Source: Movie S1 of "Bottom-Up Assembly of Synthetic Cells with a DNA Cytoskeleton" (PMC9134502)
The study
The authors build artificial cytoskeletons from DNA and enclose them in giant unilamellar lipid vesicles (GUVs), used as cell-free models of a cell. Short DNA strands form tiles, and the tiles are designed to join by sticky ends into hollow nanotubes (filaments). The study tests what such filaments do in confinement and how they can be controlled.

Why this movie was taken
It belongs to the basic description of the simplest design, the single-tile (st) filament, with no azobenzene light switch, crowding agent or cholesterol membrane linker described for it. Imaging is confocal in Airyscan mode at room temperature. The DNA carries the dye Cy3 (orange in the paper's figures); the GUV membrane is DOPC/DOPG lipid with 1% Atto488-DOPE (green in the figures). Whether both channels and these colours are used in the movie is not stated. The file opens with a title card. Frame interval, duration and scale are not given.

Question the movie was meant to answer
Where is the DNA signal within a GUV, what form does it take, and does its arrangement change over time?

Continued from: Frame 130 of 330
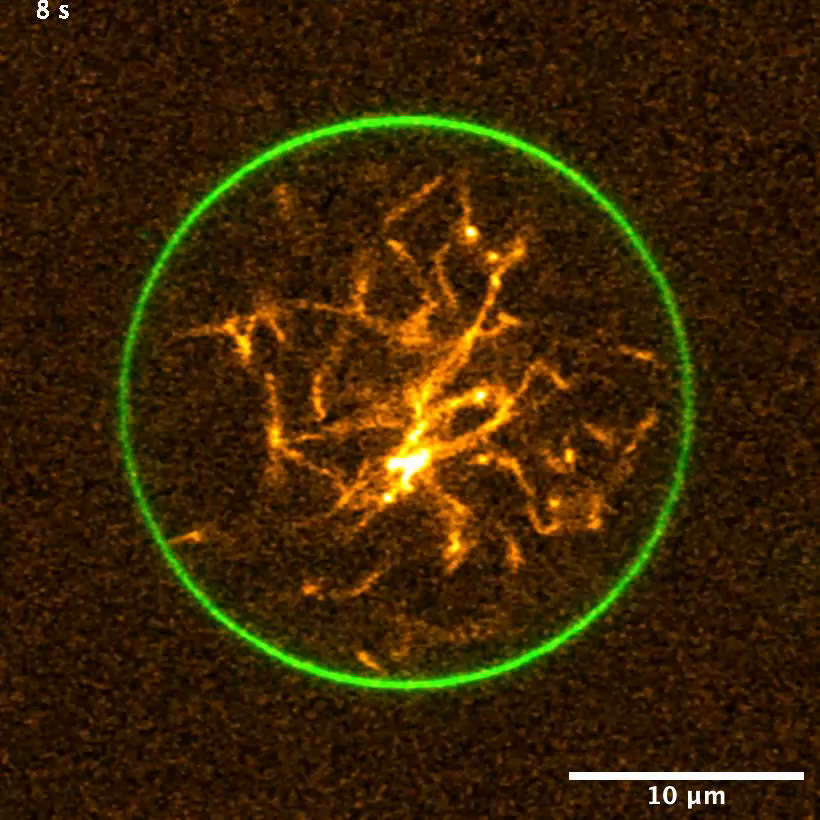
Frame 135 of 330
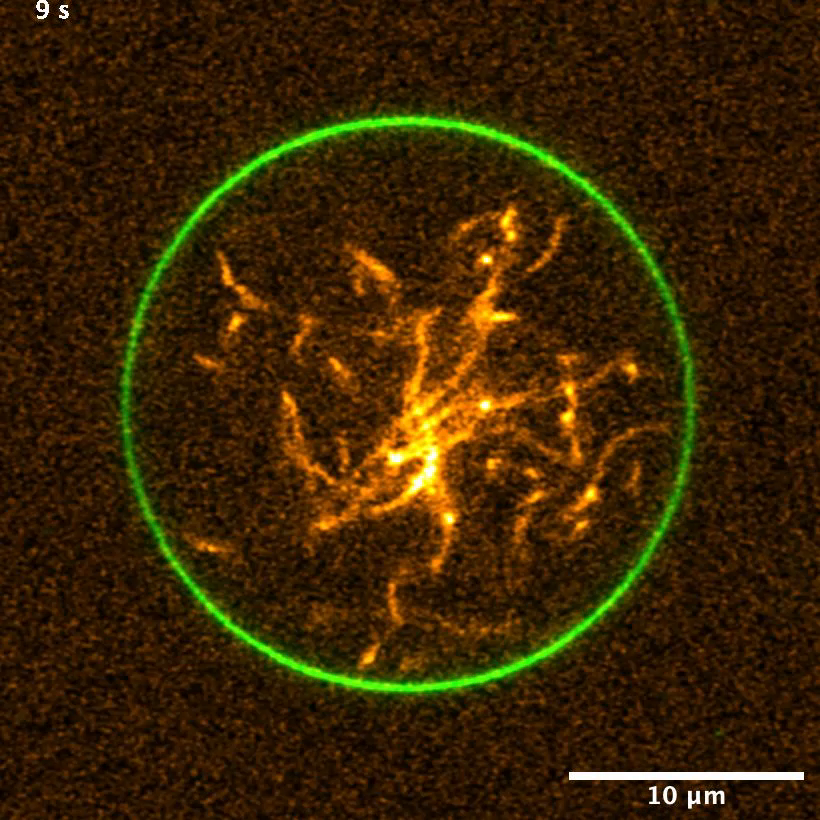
The network loosens and re-forms over about a second, with its core still in place, which again fits lasting contacts among moving filaments. The loop to the right of the hub closes into a fan of strands, so it was probably only a crossing. The hub then becomes star-like, and its knot opens into a curved bundle with a separate bright spot beside it.

The short side branch on the long upper-right filament is more stable. It keeps nearly the same position while swinging, and briefly shows as an arm several micrometres long before looking short again. That suggests true attachment, with most of the arm often out of focus; tile loss could hardly shorten it so fast. Below the hub, an arm about 7 µm long comes into view, then bends and breaks into pieces, probably also by leaving the section.

I was too confident about the third junction: its node shifts and is now just a bent strand. The lower-left filament lingers near the wall but draws inward, so it is not tethered.

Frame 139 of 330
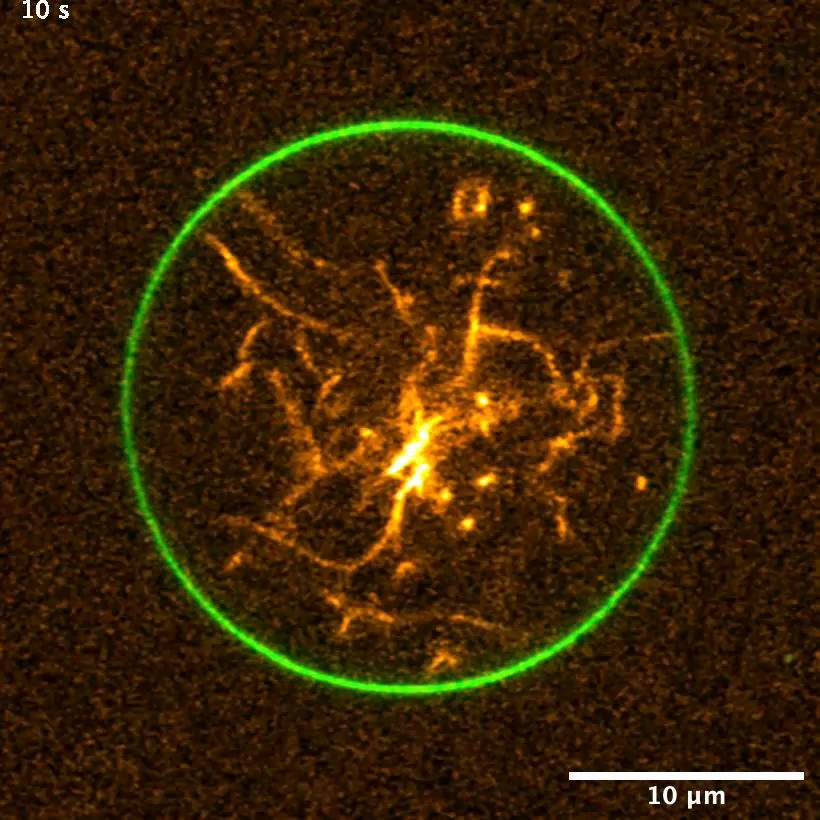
The side branch on the upper-right filament behaves as a real, flexible attachment. Over about a second its base stays on the filament while the branch goes from a short stub to an arm about 4 µm long that bows toward the right wall, as expected if most of it had been out of focus. The stretch joining this filament to the hub fades at the end, most simply by leaving the section.

A long filament reaching inward from near the upper-left wall also comes into view, and for part of this second a faint curved strand joins it to the upper-right filament near the branch. That link shortens and is lost by the end, so it could be a brief contact or only overlap.

In the hub, two bright bundles form a V, then close side by side into a thick bar, another reversible alignment. Below it, an arc to the lower left links to the hub, separates, then appears joined again, so overlap remains possible.

On the right, a faint filament keeps its tip at or near the membrane, but the contact point shifts by about 2 µm, suggesting sliding or different filaments rather than pinning. A roughly 1.5 µm ring near the upper wall is tight for such stiff nanotubes, so it is probably crossing pieces.

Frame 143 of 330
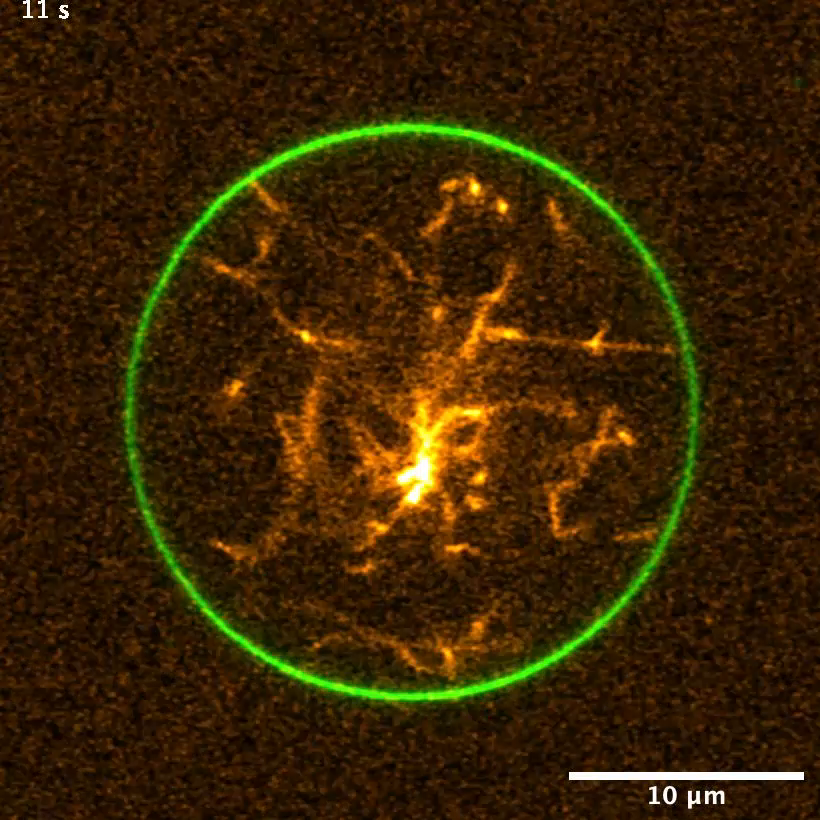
The upper-right filament keeps its links while thermal motion swings it through the section. The stretch to the hub, lost last time, returns within a second, first curved and then as a nearly straight line about 10 µm long, before dimming again near the hub. That supports loss of focus rather than breakage. The base of its side branch holds, while the branch turns from a bowed arm into a straight line of about 8 µm reaching the right wall. Tiles could not add that length so fast; the branch has probably lined up with the faint filament already there. That filament's tip stays at or near the membrane within about 1 µm, so brief sticking is possible, but the wall is not dented and no shell forms.

The hub's thick bar frays into a fan of strands, partly realigns, then gathers into an upright knot with a hooked arm. The lower-left arc is lost and the small ring falls apart into pieces, as expected if it was only a crossing.

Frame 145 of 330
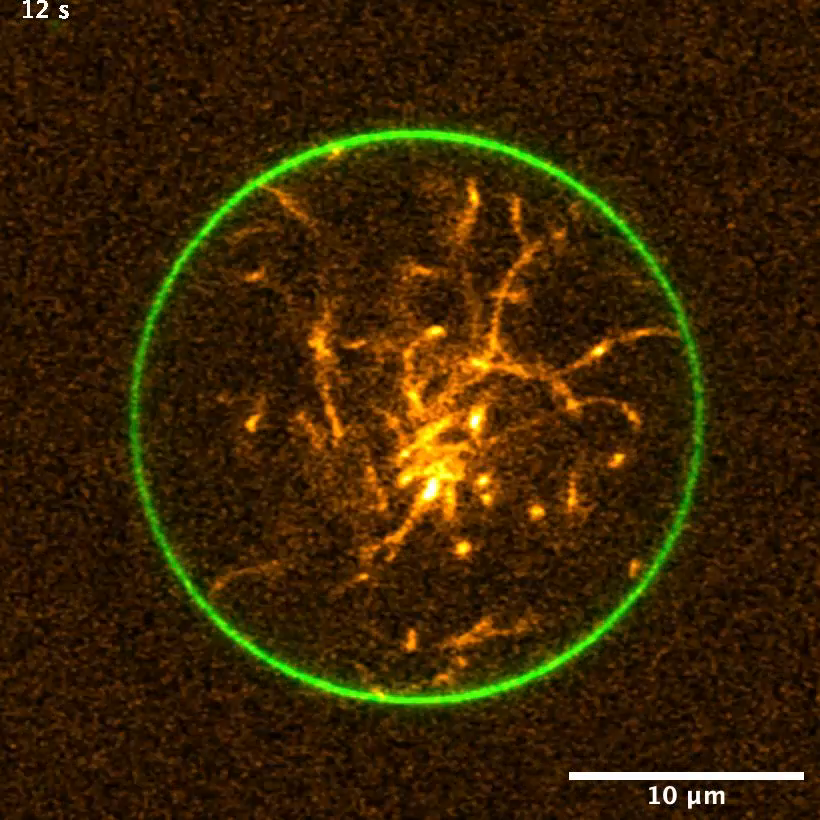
The network relaxes into a more open shape while its main links survive, as thermal bending about lasting contacts predicts. The straight line to the right wall buckles into a shallow V, then becomes an S-curve that forks about 2–3 µm from its base. One arm bends up to the membrane and the other droops into the lumen. This supports my view that the line was more than one filament briefly aligned. The base of the branch shifts by only about 1 µm, and a bright spot farther along stays nearly in place, perhaps a crossing or attachment. The parent filament bends above the branch.

In the hub, the hooked arm curls toward a loop, then the upright knot opens into a fan of strands, while the lower-left arm stays rooted. Loosely associated nanotubes pivoting and splaying would explain this without tile loss.

A few tips and small Cy3 spots meet the membrane, but it stays round and no shell forms.

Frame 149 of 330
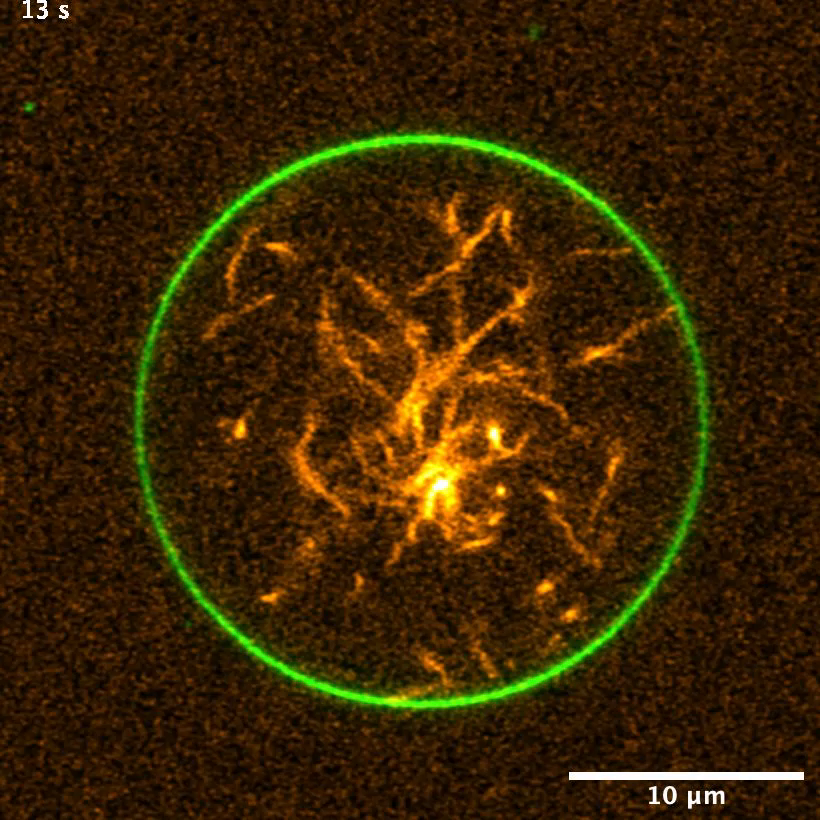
The filaments draw into a clearer two-level network: the lower knot tightens while a second convergence above it sends out a fan of arms. Over about a second, the hub's splayed strands become star-like, then compact. About 3–4 µm above it, several filaments run together in a thick stem before spreading toward the upper wall. This supports the stretch of side-by-side association seen earlier, although overlap within the section could still add to it.

The upper-right filament straightens, and a small stub along it stays within about 1 µm, as a real attachment should. The base of its longer right-hand branch, however, shifts about 2 µm toward the hub. It may be sliding along the stem or merely crossing it, so I was too firm in calling it fixed. The arm touching the right wall now appears separate from this branch, through lost focus or because it was always another filament; its contact shifts about 1 µm.

A short filament lingers against the lower membrane, but no shell forms.

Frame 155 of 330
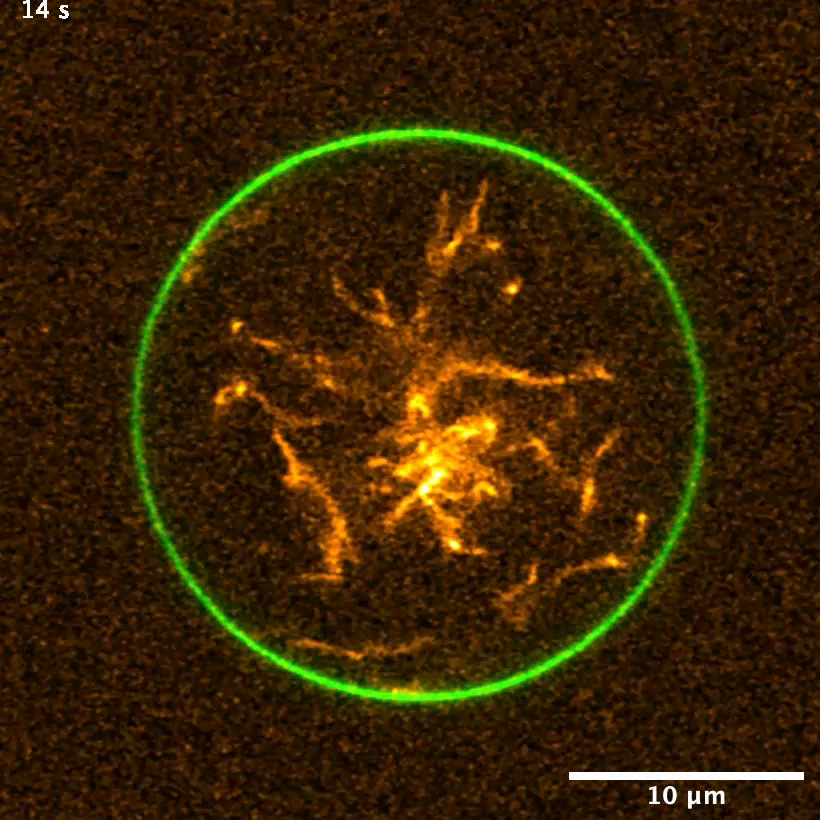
The two-level network keeps its lower hub and the convergence about 3–4 µm above it while the filaments between and around them rearrange, again favouring lasting contacts over chance crossings. Over about a second, the tight knot I described opens into a broad, many-armed star. Strands pivoting and sliding, or tilting into the section, would explain this without new polymerisation.

The upper fan first shrinks to a Y, reappears as a V with several curved arms, then fades to a haze that probably marks filaments out of focus. What stays sharp is a filament bending from this convergence toward the right wall, about 7–8 µm long. To the left, a long filament joins the hub through a straight strand, then appears separate, so that link was either weak or only overlap.

The arm touching the right wall is no longer there, weakening the case for sticking. Near the upper-left wall, a straight filament about 5 µm long first spans the curve with one end at the membrane, then swings or tilts until only Cy3 lying against the membrane is left. Such a stiff rod can meet a curved wall along its length only if it bends or is seen partly out of focus. Another filament aligns just inside the lower membrane, as confinement would favour, but no shell forms.

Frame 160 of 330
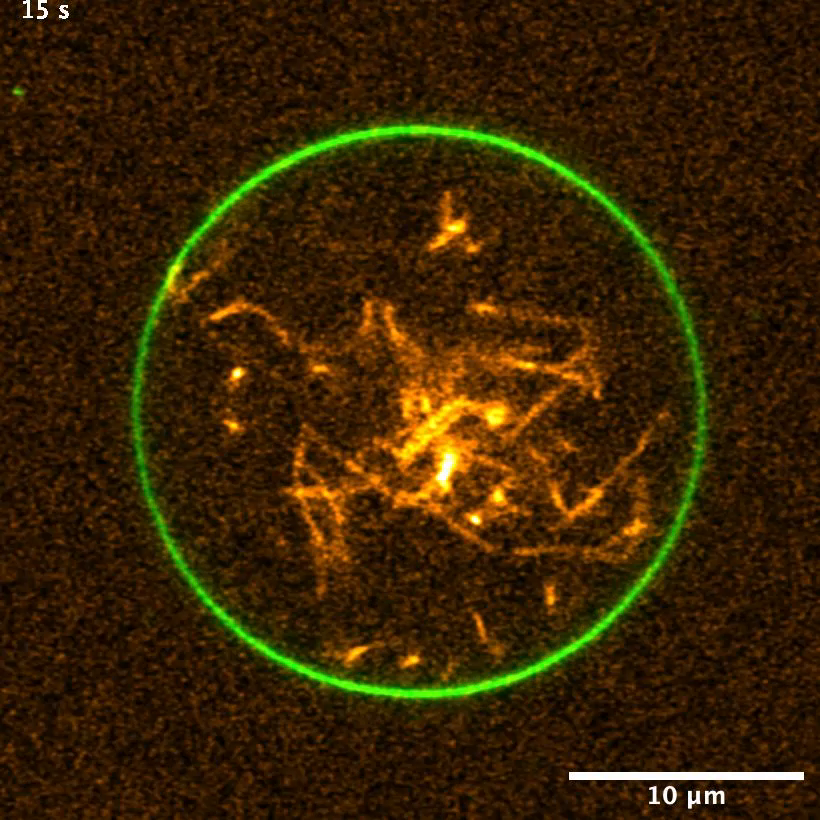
The network repeatedly remakes its links to the surrounding filaments while its core survives, with the clock moving only from 14 to 15 s. To the left, filaments I last saw separated from the hub rejoin it through several strands, then through two roughly parallel ones about 7 µm long, before loosening into a triangular mesh still faintly connected. That return favours a flexible connection moving through the section over chance overlap, though these may not be the same strands.

The hub's star gathers into a dense upright knot, then separates into a bent bundle above a short bright rod, another reversible alignment. On the upper right, the single long filament gives way to strands meeting about 7 µm from the hub, perhaps two crossing tips.

Near the upper wall, a small, many-armed cluster stays within about 1 µm while its arms pivot, so filaments probably associate outside the hub too. Cy3 remains on the upper-left membrane throughout, but its brightest point slides about 2 µm along the wall and splays into several short strands. This is longer contact without pinning to one spot; the membrane stays round and no shell forms.

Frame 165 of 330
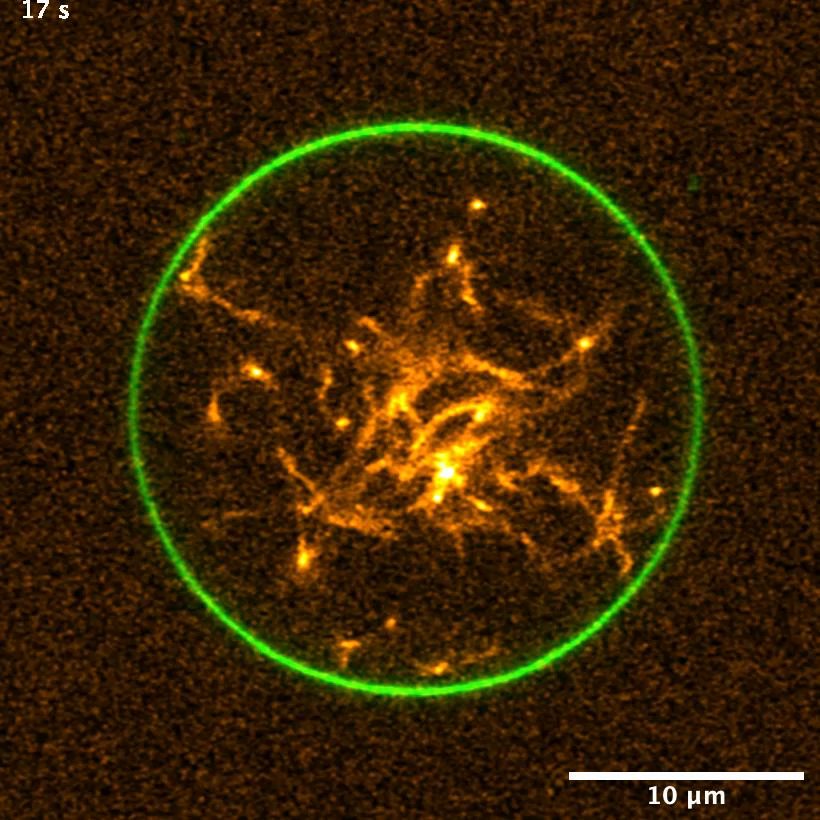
The network keeps its hub while its outer connections are remade, and the filaments near the upper-left wall give the best evidence so far for more than fleeting contact. Cy3 first reached the membrane there at 14 s, and between 15 and 17 s it stays within about 1 µm along the wall while the filaments turn into a V, one arm reaching several micrometres into the lumen. The signal on the membrane itself weakens, however, and the brightest point now lies about 0.7 µm inside it. Filaments trapped beside the wall by their neighbours would explain this at least as well as weak sticking, and the membrane is not pulled inward.

In the hub, the bent bundle merges with the rod below into a dense star, then opens into arched strands above a compact knot, so these remain reversible alignments. The small upper cluster loosens into an inverted V and shifts about 1 µm toward the hub; its arms are evidently flexible, and it may not be a compact, independent unit as I implied. On the right, separate filaments come together in a many-armed crossing, perhaps only overlap. The left mesh remains linked to the hub through changing strands.

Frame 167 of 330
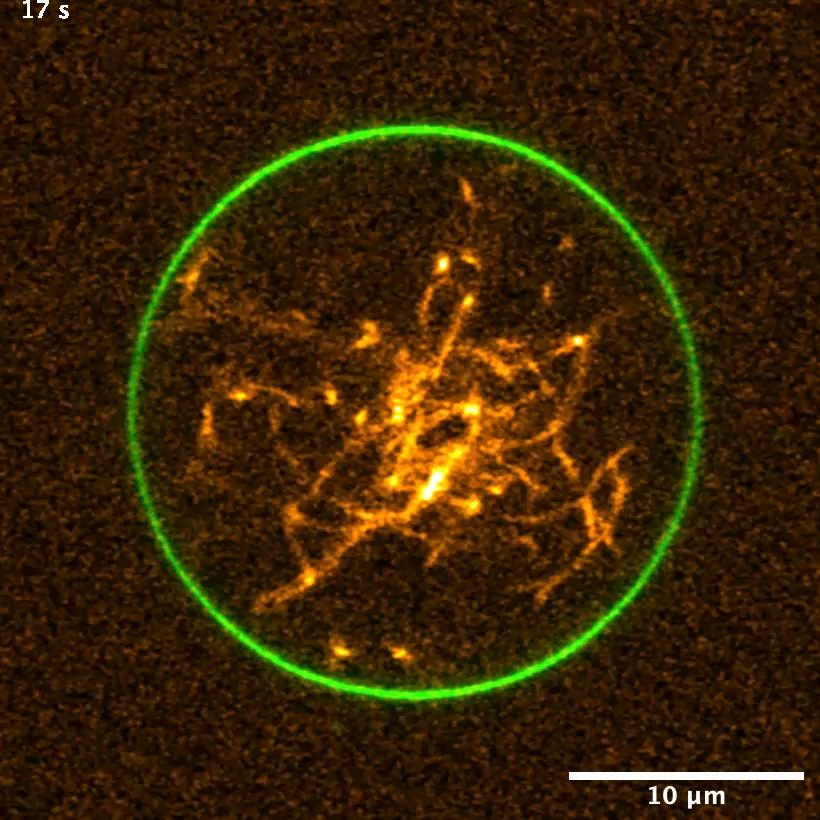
Under a second of thermal motion brings more of the network into view as a connected web, with several contacts holding while the filaments between them bend. Near the right wall, the many-armed crossing stays within about 1 µm although its arms swing and bow into a narrow loop. That strengthens the case for real association there over the chance overlap I allowed.

The apex of the inverted V above the hub is similarly steady, and a straight strand about 3–4 µm long now lies below it, reaching the upper convergence. It may therefore be part of the main network after all.

In the hub, the compact knot stretches into a bright rod lined up with a branched arm about 9 µm long to the lower left. The bright spot along that arm was already nearby, so the arm probably tilted into the section rather than grew. The arched strands and rod enclose a small opening, perhaps another crossing.

At the upper left, the V blurs and its brightest part lies about 1 µm inside the membrane, with little Cy3 left on the membrane itself. The contact of the past 3 s is therefore releasing or leaving the section, and no shell forms.

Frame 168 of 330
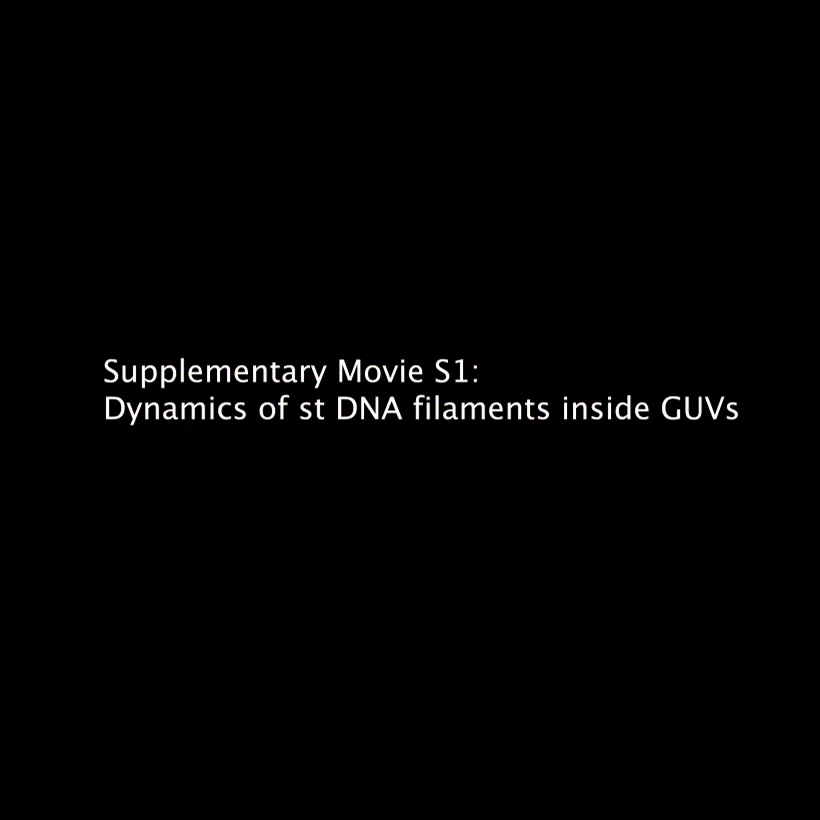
The filaments did not change here: the recording of this GUV ends at 17 s and the title card returns, so the loss of Cy3 and Atto488 signal is an edit, not disassembly or vesicle rupture.

Across those 17 s, the DNA stayed in the lumen as a flexible, loosely connected network. Its hub lasted throughout, while arms, bundles and most outer links rearranged within about a second. That fits thermal bending and pivoting of nanotubes around lasting contacts. What holds the hub together remains a guess: entanglement, or sticking helped by divalent cations. Total Cy3 in the section varied little, giving no sign of bulk growth or loss. Filaments did become commoner near the wall: in the zone 0.6–2 µm inside the membrane they covered about 1% of the area in the first 2 s and about 6% after 12 s, perhaps as arms spread or the network turned. The upper-left contact lasted about 3 s, sliding along the wall, and no shell formed, as expected without a linker.

A single thin section over 17 s cannot exclude slow tile exchange or longer-term coarsening. If the same sequence now replays, it will add no independent evidence; a different vesicle would test whether a hub is typical.

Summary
DNA tiles have already assembled into semiflexible nanotubes when the recording starts, so the movie shows finished filaments moving, not polymerisation. From 0 to 17 s, in one GUV about 24 µm across, the Cy3-labelled filaments form a loosely connected network in the lumen. They converge on a dense hub 2–3.5 µm from the vesicle's centre, always on its lower side. The hub persists throughout, but its strands line up, cross, knot and splay within about a second. Around it, arms up to about 10 µm long swing, bend and fade from view; several reappear nearby, as expected if they leave and re-enter the thin optical section. From about 4 s a long branched filament extends from a second convergence about 3 µm above the hub, and at 12–14 s this convergence is clearest, with a fan of arms. Links farther out are remade repeatedly. The filaments have no motors or fuel. Tile-by-tile growth is far too slow, at well under one 14-nm layer per second for a related nanotube at 38 °C (PMC5645730). Thermal bending and pivoting around lasting contacts is therefore the likeliest cause. The membrane stays round, and no shell forms.

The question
The movie answers this clearly for one vesicle over 17 s, and only partly for GUVs in general. The DNA signal lies mainly in the lumen, as thin, curved filaments converging on an off-centre hub, with scattered short rods and spots that may be parts of longer filaments (frames 113, 130 and 149). Its mean intensity falls steadily from the centre to the wall. The paper's bundled and cholesterol-linked filaments look the opposite, with a bright rim and a nearly empty lumen. Only a few tips or segments reach the membrane here, though filaments just inside it become commoner, covering about 1% of that zone at first and 6% after 12 s. The arrangement does change: arms, bundles and outer links differ within a second, while the hub persists (frames 96–167). Total Cy3 in the section hardly changes. A single section cannot give true lengths, separate joining from overlap, or exclude slow growth or coarsening. The title card at frame 168 ends the recording, and the rest of the file replays it.

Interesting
First, filaments share a hub although no crowder or linker is described. In other work, single-tile nanotubes in 10 mM magnesium without a crosslinker stayed evenly spread in an open chamber (PMC10940629), so magnesium alone may not be enough. Entanglement in a small volume, a higher DNA concentration, divalent-cation bridging or mismatched sticky ends could add to it. I am confident that the hub persists, but unsure why. Varying magnesium and DNA concentration, altering sticky ends and fast 3D imaging of many GUVs would test this.

Second, the hub stays off-centre and keeps its place relative to the vesicle as the vesicle drifts about 1 µm. Its typical displacement within the vesicle is about 0.4 µm after 0.3 s and only about 0.7 µm after 6–12 s, so it wanders little. Slow diffusion of a large network could explain this, as could wall contact above or below the section. I am fairly sure of the position, but the cause is a guess. Longer tracking in 3D would separate slow wandering from anchoring.

Third, Cy3 stays at the upper-left membrane for about 3 s (14–17 s), sliding about 2 µm along it and then drawing about 1 µm inward. Other contacts, on the left (about 7 s) and upper right (about 6 s), last about a second. The sliding argues against firm attachment, and divalent cations did not attach unmodified DNA to fluid zwitterionic membranes in other work (PMC8154537). Trapping beside the wall is perhaps likelier than sticking; my confidence is low. Comparing dwell times with different DOPG and magnesium levels would distinguish them.

